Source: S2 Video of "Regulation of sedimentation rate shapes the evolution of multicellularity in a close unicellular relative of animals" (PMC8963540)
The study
The authors work with the ichthyosporean Sphaeroforma arctica, a close unicellular relative of animals that grows as a coenocyte (one cell with many nuclei). Starting from one ancestral clone, they kept ten replicate cultures (S1 to S10) for 56 daily transfers, each time passing on the cells that sank fastest in a tube, then compared the evolved cells with the ancestor.

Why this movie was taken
It follows living, synchronized cells of the ancestor and three evolved strains under the microscope. Four panels, left to right: AN (ancestor), S1, S4 and S9 (evolved). Grayscale transmitted-light images; no stain or fluorescent marker is mentioned for this movie. Cells are in marine broth at 12°C. One frame every 30 min; the printed clock runs from 00:00 to 34:00 (hours:minutes), but what time zero corresponds to is not stated. Scale bar 50 µm, in the right panel.

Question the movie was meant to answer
How do cells of each strain look and behave over the life cycle, and do the evolved strains differ from the ancestor, and if so when and how?

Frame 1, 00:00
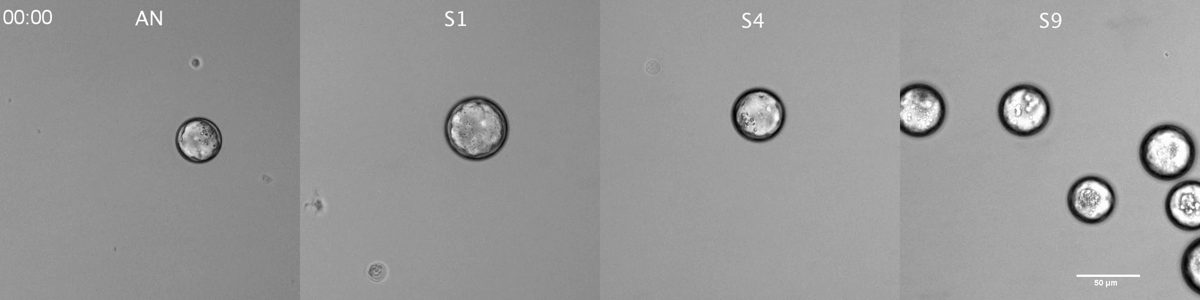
Each sphere is a *Sphaeroforma arctica* coenocyte, a walled cell whose many nuclei share one cytoplasm. Earlier work shows that its nuclei divide in synchrony without cytokinesis while the cell enlarges (PMC6013282). Growth ends in cellularization: an actomyosin network organizes at the cortex and the plasma membrane folds inward around the nuclei, forming a transient, epithelium-like layer. The new cells then round up, make their own walls and leave the mother (PMC6855841); most hold one nucleus, but newborns with two or four are also reported (PMC6013282).

Selection for fast sinking could have acted on several steps: cell size, cell density (for example, more nuclei per volume), or failure of sister cells to separate, since a clump sinks faster than its members. Following each strain through the cycle should show which step changed.

For now, all four strains are at a similar stage, as intact round coenocytes roughly 38–52 µm across, so growth is already well advanced. None shows clear internal partitions or released daughters. The S1 cytoplasm has a granular, lobed edge beneath a smooth outer boundary, which could be vacuoles or lipid inclusions, or perhaps early cortical reorganization; without a membrane or nuclear marker I cannot tell. S1 is the largest of the fully visible cells and the ancestor among the smallest, but with so few cells that is not evidence of a strain difference. The S9 coenocytes lie near one another but most are clearly separate.

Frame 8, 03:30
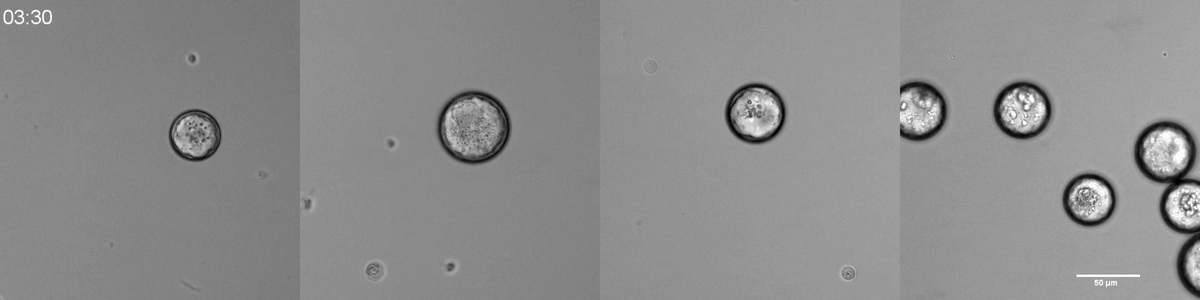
All four strains are still in the growth phase: every fully visible coenocyte enlarges gradually, with no sudden jump, while staying round and undivided. Diameters rise by roughly 8–13%, so a sphere gains about a quarter to nearly half its volume in 3.5 h. The wall must be yielding and adding material as the cytoplasm expands. Biosynthesis and water uptake probably both contribute, and synchronous nuclear divisions may be continuing, but nuclei cannot be identified here. The ancestor grows about as much as the evolved cells, so there is no strain difference in growth yet.

In S1, the lobed cytoplasmic edge smooths out by about 02:00 and the interior becomes evenly, finely granular. That weakens my earlier suggestion of early cortical reorganization and fits shifting vacuoles or inclusions better. Two neighbouring S9 coenocytes now touch because both have swollen into the gap between them; this is contact between separate cells, not evidence of sister cells failing to separate.

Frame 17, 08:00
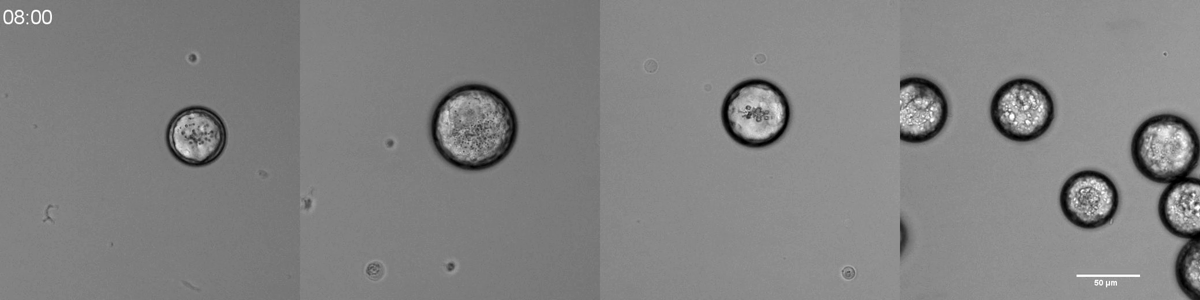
All four strains continue to grow as undivided coenocytes, and no internal partitions or released daughters are visible. The ancestor keeps pace with S1: its diameter rises by about 17%, against 19% in S1 and 14% in S4, so each adds roughly a half to two thirds in volume. The S9 cells gain only 10–12%, and the two isolated ones barely widen after about 07:30, so they may be nearing the end of growth. Fast growth is therefore not peculiar to an evolved strain here, although one cell per panel cannot establish rates. Expansion stays smooth and round, as expected if the wall yields evenly under internal pressure while new wall material is added.

The cytoplasm is also reorganizing. In the isolated S9 coenocyte, an off-centre granular cluster becomes more central while small refractile granules spread around it, and a neighbour's large inclusions give way to smaller ones. This is probably redistribution or remodelling of vacuoles and lipid stores, though focal shifts could contribute; ordered cortical furrows, which would signal cellularization, are absent. The touching S9 cells keep separate, rounded outlines, so their contact still looks like crowding from growth.

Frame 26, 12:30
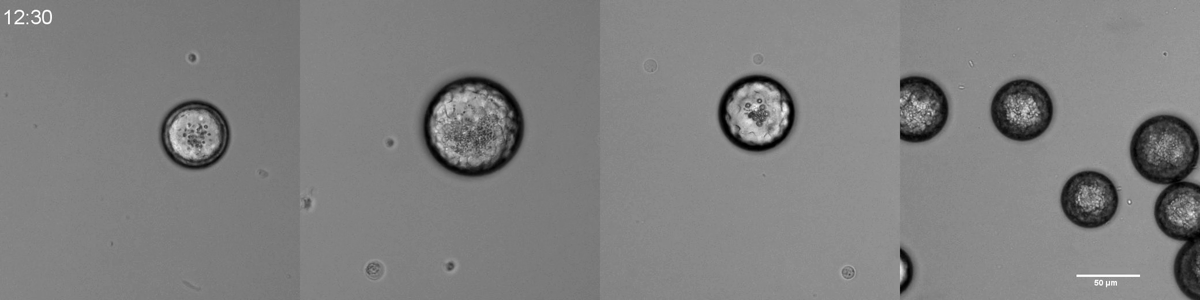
The S9 coenocytes have stopped enlarging and are probably preparing to cellularize, while the ancestor, S1 and S4 keep growing. S9 diameters stay flat or fall by about 3%, whereas the other three gain roughly 12–17%. From about 09:30 to 11:00, the S9 cells darken from the periphery inward, leaving a shrinking, finely granular bright centre by 12:30. The cells change at slightly different times, which argues against one focus shift. Earlier *S. arctica* work describes just this sequence: growth stops, and a dark front advances from the cortex for hours, while membrane folding occupies only about the last 40 min before daughters become distinct (PMC6855841). The darkening is therefore more likely denser or reorganized cortical cytoplasm than membrane folds, and no furrows are resolved here.

S1 and S4 develop lobed cytoplasmic margins while still expanding, so vacuoles or inclusions pressed against the cortex remain likelier than cellularization.

S9 may therefore leave growth earlier. However, the panels may not share a starting stage, and the other strains show one cell each. S9 itself is not uniform: a coenocyte that drifted in at the left edge still has bright cytoplasm. The touching S9 cells remain distinct.

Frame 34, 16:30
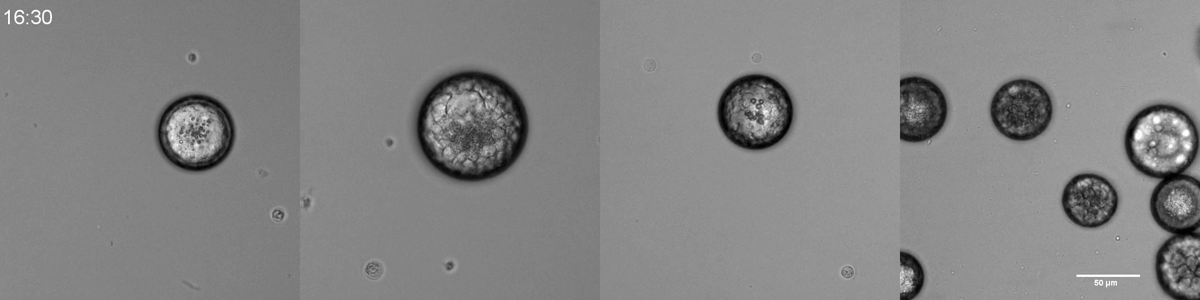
The S9 coenocytes now pass, one after another, through an abrupt internal reorganization. This strengthens the case that the peripheral darkening led into cellularization. The lowest cell in the touching group goes first, around 13:00; its large neighbour follows by 14:30, and the two isolated cells by 15:30 and 16:30. In each, the granular centre and darker surround give way to coarse units or dark partitions within half an hour to an hour. Earlier *S. arctica* work calls this the "flip": the ingrowing cell layer closes at the centre and its cells detach from one another, ending cellularization inside the mother wall (PMC6855841, PMC13710129). No daughters have left. The late coenocyte at the left edge still has a bright centre.

The large cell then brightens, with big globules and a slight swelling, which could be daughters separating inside or abnormal vacuolation.

S4 has stopped enlarging and darkens after about 15:00, so it is probably starting the same preparation hours after S9. The ancestor and S1 still widen by roughly 10–12%. S1's mesh-like surface is therefore likelier to be vacuoles than furrows, which would be expected only after growth ends.

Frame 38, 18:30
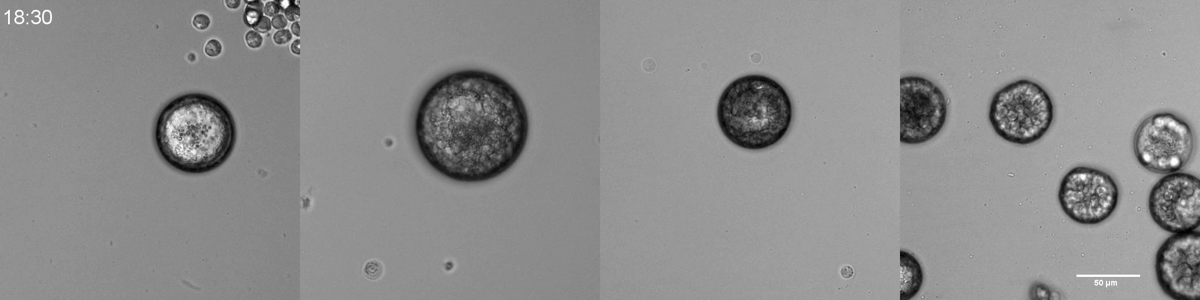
The S9 coenocytes continue to flip one at a time. The smaller touching cell flips by 17:00 and the left-edge cell by 17:30, each losing its granular centre to coarse units. The two isolated cells resolve into larger rounded units and their outlines turn bumpy, as expected if daughters now press against the mother wall. None of these has released, but a few small round cells appear at the panel's lower edge from 17:00, still in contact; they are probably daughters of an unseen S9 coenocyte.

The large S9 cell instead collapses between 17:00 and 17:30, losing about a fifth of its diameter (half its volume), and its contents then pull away from a thin envelope. No daughters emerge, so it probably lost turgor and died; its earlier globules now look like abnormal vacuolation rather than separating daughters.

S4 darkens further around a shrinking bright centre, and S1 has nearly stopped enlarging and darkens, so both are probably approaching cellularization. The ancestor still widens slightly. From 17:30, small round cells about 12–14 µm across drift into its panel, many already separate. They are probably daughters of an unseen ancestral coenocyte, which would mean the ancestor's cycle is not fully synchronous.

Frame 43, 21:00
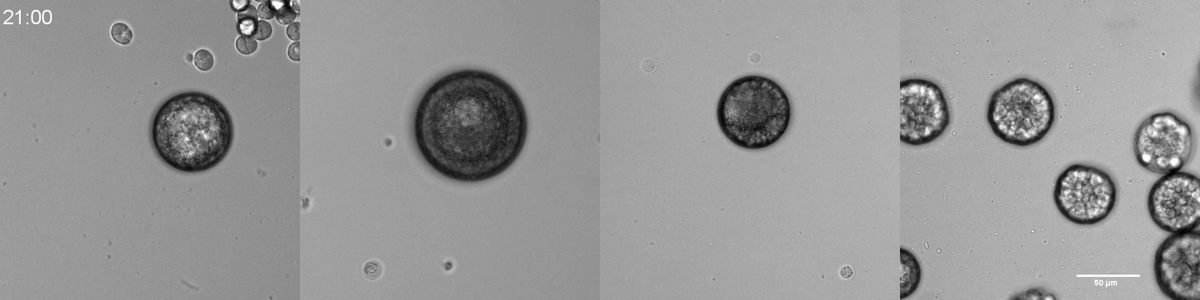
S4 goes through its probable flip, and the other two strains approach theirs. In S4, the small bright centre in its dark cytoplasm persists to 20:00, is replaced by a dark core and paler periphery at 20:30, and leaves a grey interior with a granular rim by 21:00. This abrupt switch resembles S9's, but comes about three hours after the last S9 flip I noted.

The S1 coenocyte holds its diameter while its coarse mesh becomes finer and darker, and a smoother peripheral band forms around a shrinking off-centre bright patch. Dense cytoplasm is probably accumulating at the cortex, with vacuoles displaced inward. The ancestor stops enlarging at about 67 µm by 19:00 and darkens from about 20:00, suggesting that it is preparing to cellularize too.

S9's flipped coenocytes swell again without releasing: the two isolated ones widen by about 8–10% from 17:30, roughly a quarter to a third in volume, probably because the enclosed daughters take up water or grow. The upper left-edge cell brightens into coarse units, whereas the late coenocyte below it has darkened but kept its bright centre, so S9 is not synchronous. The ancestor panel's loose small cells drift independently, so they have separated, and they widen from about 13 to 16 µm, as expected if they have begun growing. Whether S9's daughters will separate is still untested.

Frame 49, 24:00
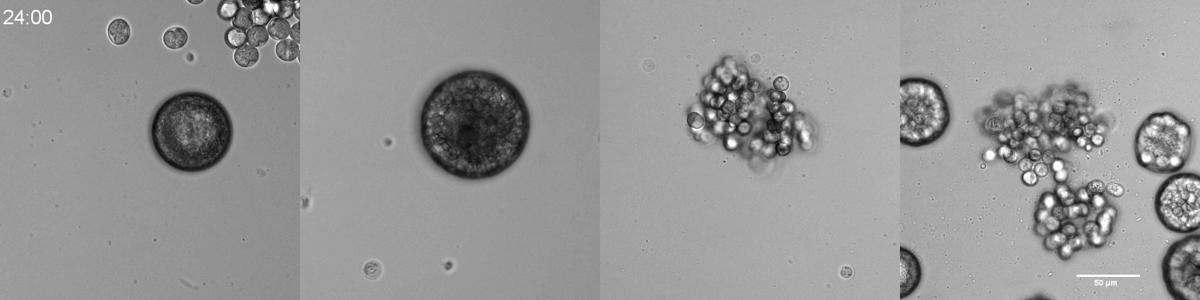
Evolved coenocytes now release their daughters, which stay together. The upper isolated S9 cell opens between 21:00 and 21:30, its lower neighbour between 23:00 and 23:30, and S4 between 23:30 and 24:00. Each intact sphere is replaced within one frame by a looser, wider mass of round cells roughly 12–14 µm across, so the mother wall probably ruptures suddenly. The compartments were therefore true daughters. S4 takes about 3.5 h from flip to release, against roughly 5 and 8 h in these S9 cells.

The first S9 mass remains cohesive after 2.5 h, although it turns as its neighbour opens beside it at 23:30. A small group of cells then lies loose between the two masses and could come from either. Incomplete separation or sticky surfaces could hold the rest together. The ancestor's loose daughters favour a strain difference, but their release was unseen and some still crowd together, so time since release is not matched.

S1 shows fine radial lines across its peripheral band at 22:00, as ingrowing membrane furrows would, and flips by 22:30, when its bright patch gives way to a dark core and speckled periphery. That order fits earlier work, where furrows grow in about 40 min before the flip (PMC6855841). The ancestor keeps darkening around a shrinking centre, consistent with approaching cellularization.

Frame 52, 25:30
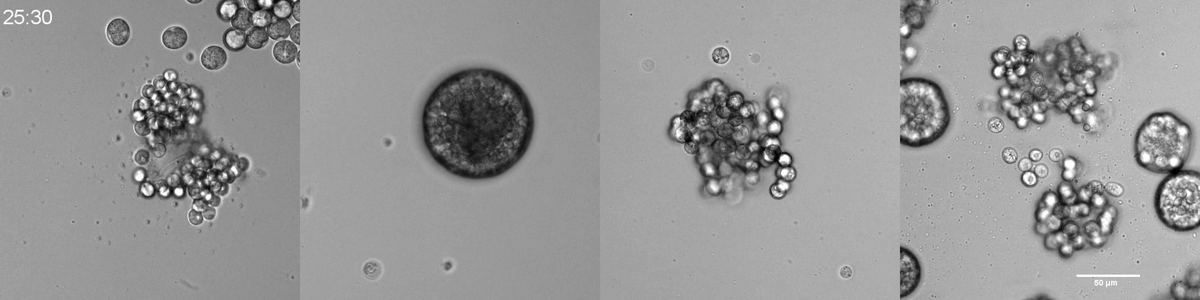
The ancestor completes cellularization, giving this movie's first time-matched comparison of daughter release. Its coenocyte flips by 24:30, when the even bright centre gives way to lobes and an off-centre pale patch. It then opens between 25:00 and 25:30 into two groups of round daughters, with fibrous-looking material (perhaps wall remnants) between them and fine debris around. Flip to release takes about 1 h, against 3.5 h in S4 and longer in S9. That need not be a strain difference: this is one ancestral cell, and the post-flip interval was already variable in earlier *S. arctica* work (PMC6855841). Fresh ancestral daughters also crowd together, so clumping at release alone does not distinguish the strains; later dispersal will.

S4's daughters shift by 24:30, some forming a row, then hold nearly fixed positions, as expected if they adhere. S9's first mass turns away by 25:00 and leaves a few single cells behind, so its cohesion is strong but incomplete; other loose cells beside it may belong to its neighbour. Another S9 coenocyte, the lowest of the touching group, releases between 24:30 and 25:00, about 12 h after its flip. The late left-edge S9 coenocyte flips only now, by 25:00, when its bright centre breaks into coarse units, so flips within S9 span about 12 h. S1 remains intact, its dark core broadening.

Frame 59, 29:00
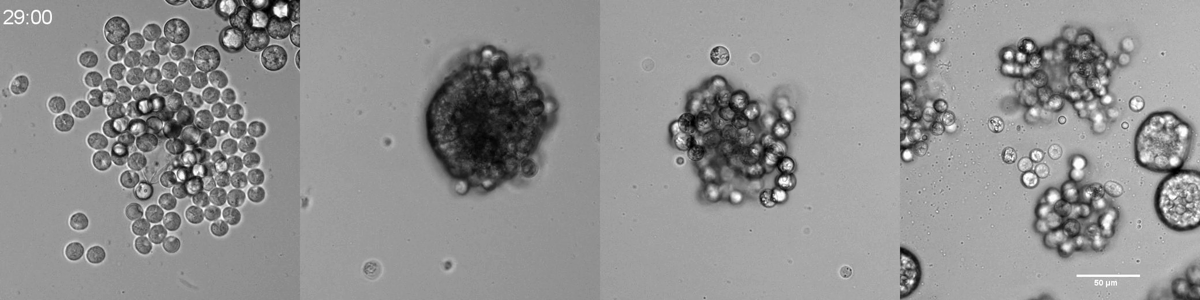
The ancestor's daughters separate almost at once, while the evolved daughters stay attached. This is the dispersal test the last note was waiting for. By 26:00, within an hour of release, the two ancestral groups have slumped into a loose sheet of distinct round cells around a small heap. More cells drift off by 29:00, as expected if unattached cells settle under gravity. S4's cluster still piles up and holds its shape about 5 h after release, and S9's first mass remains largely together after more than 7 h, losing only a few cells. Cell-cell adhesion or shared wall material probably holds them, but this movie cannot distinguish the two.

S1 also releases, about 3.5 h after its probable flip, but gradually. Daughters push through one end by 26:00, the opposite end by 26:30–27:00 and one flank from 28:00, so the wall seems to yield locally, and most daughters stay packed. The left-edge S9 coenocyte opens between 26:30 and 27:00; two others remain closed.

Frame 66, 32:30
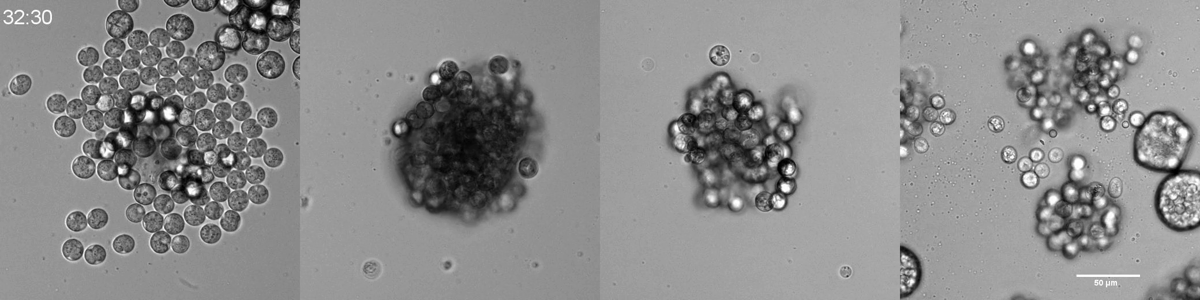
S1's daughters stay together as the enclosing outline opens further. Between 29:30 and 30:00 the dark rim of the last smooth flank fades, a chain of round daughters swings out beside it, and the mass widens. It then shifts by 32:30, with few cells leaving. The wall may have torn there or turned out of the plane of focus, so remaining enclosure and attachment between daughters could both hold the mass. The chain's cell-to-cell contacts lie outside the outline, however, and favour adhesion or shared wall material for those cells.

S4's cluster barely moves, some 8.5 h after release, yet its daughters grow in place: cells in the outer row widen from about 14 to 16 µm or more while keeping the same neighbours. S9's first mass rearranges around 30:30–31:00 into two lobes with a thin connection and a few peripheral cells, so its attachments hold locally but the whole can bend or partly split. Two other S9 coenocytes are still closed.

The ancestor's central heap shrinks slightly as more daughters settle into the sheet. Many have widened from about 13 µm to 15 µm or more since 28:00, and the older loose daughters beside them now exceed 20 µm, probably because separated daughters have begun the next round of coenocytic growth.

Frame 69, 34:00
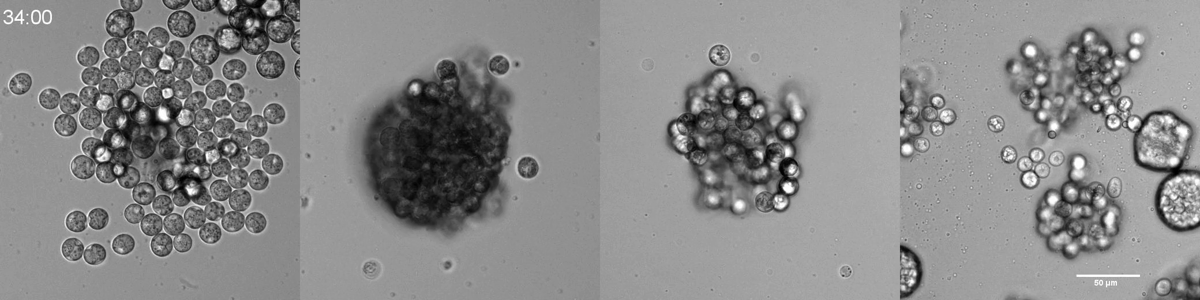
S1's daughters shift as one body rather than dispersing: most of the movement comes between 32:30 and 33:30, when the packed mass slides or rolls about 20 µm sideways while nearby single cells stay put. The former edge chain comes to lie over the mass, and a smooth, dark, rounded flank appears with daughters visible inside it. This may be surviving mother wall turned into view, so enclosure could still contribute to S1's cohesion.

S4 remains clustered about 10 h after release, and S9's first mass keeps its two lobes after more than 12 h, with two neighbours still closed. The ancestor's daughters make only small shifts around their heap and stay a loose sheet, while continuing to enlarge to about 16 µm; the older loose ones have reached about 22 µm. S4's clustered daughters reach about 17 µm, so staying attached does not stop their growth. The clearest strain difference thus comes after cellularization, when ancestral sisters disperse and evolved sisters mostly remain together. S4 and S9, whose enclosing outlines have gone, best support adhesion or shared wall material; neither can be identified without markers.

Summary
*Sphaeroforma arctica* grows as a walled, multinucleate coenocyte, then divides its cytoplasm into many daughters within the mother wall. Here coenocytes of all strains enlarged smoothly without dividing. The watched S9 cells stopped growing first (about 07:30–09:00), then S4 (about 15:30), S1 (about 18:00) and the ancestor (about 19:00). Each darkened around a shrinking bright centre for hours. Known work describes this dark front, then about 40 min of actomyosin-dependent membrane infolding, then the "flip", when the new cells detach (PMC6855841). Fine radial lines in S1 at 22:00 may be such furrows.

The flip came at 13:00–17:30 in six S9 coenocytes but only by 25:00 in a seventh, about 20:30 in S4, 22:30 in S1 and 24:30 in the ancestor. Watched S9 coenocytes swelled again, then released between 21:30 and 27:00; S4 released by 24:00, the ancestor by 25:30 and S1 gradually from 26:00. Ancestral sisters soon spread into a loose sheet, whereas evolved sisters mostly stayed together to 34:00. One S9 coenocyte collapsed at 17:30, and two others were still closed at the end.

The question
The movie answers this partly. All four strains follow the same sequence: growth, cellularization and release. The evolved strains differ most clearly after release: ancestral daughters clump at 25:30 but have separated by 26:00 and form a sheet at 34:00, while S4 stays clustered for 10 h and S9's first mass, though it loses cells and bends into two lobes, for more than 12 h. S1 also stays together, but remaining mother wall may help hold it. The study's membrane-dye movie (S3 Video) repeats the contrast: ancestral daughters spread within a frame of release, and all three evolved strains stay clumped. Clumping could therefore explain fast sinking, though sinking is not measured here. Differences in timing and size are weaker, because only one to a few coenocytes per strain are shown, S9 alone spans 12 h, and time zero is undefined. The adhesive or wall material is unidentified.

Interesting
1. Enclosure after the flip varies widely: about 1 h in the ancestor, 3.5 h in S4 and S1, and 5 to 12 h in S9. It probably is not the selected trait. In S3 Video the ancestor, S1 and S9 all take about 2–3 h, and earlier wild-type work found this phase variable, with one cell not releasing during its movie (PMC6855841). Opening and sister separation may therefore be independent steps. Moderate confidence; time many cells per strain, and test whether wall-degrading enzymes dissolve clumps.

2. Coenocytes flip at very different sizes, from about 47 µm across in S9 to 90 µm in S1, so no single diameter triggers it. Nuclear cycles keep time independently of volume (PMC6013282), and a threshold nuclear density at the cortex is reported to start cellularization (PMC13710129). S9 might reach that density while smaller. Low confidence, since starting stages may differ; count nuclei in live, labelled cells and compare with surface and volume at the flip.

3. Clumped daughters keep growing. S4's outer-row cells widen from about 14 to 17 µm while keeping their neighbours, and ancestral daughters from about 12.5 to 16 µm when free; clumped S9 daughters enlarge in S3 Video, although loose S9 singles here gain only about 1 µm. Clumps could thus persist into the next coenocytic cycle as clonal clusters, and S3 Video does begin with clustered S1 and S4 coenocytes. Moderate confidence; follow one S4 clump through a second cycle, and mix two labelled clones to see whether clusters stay clonal.

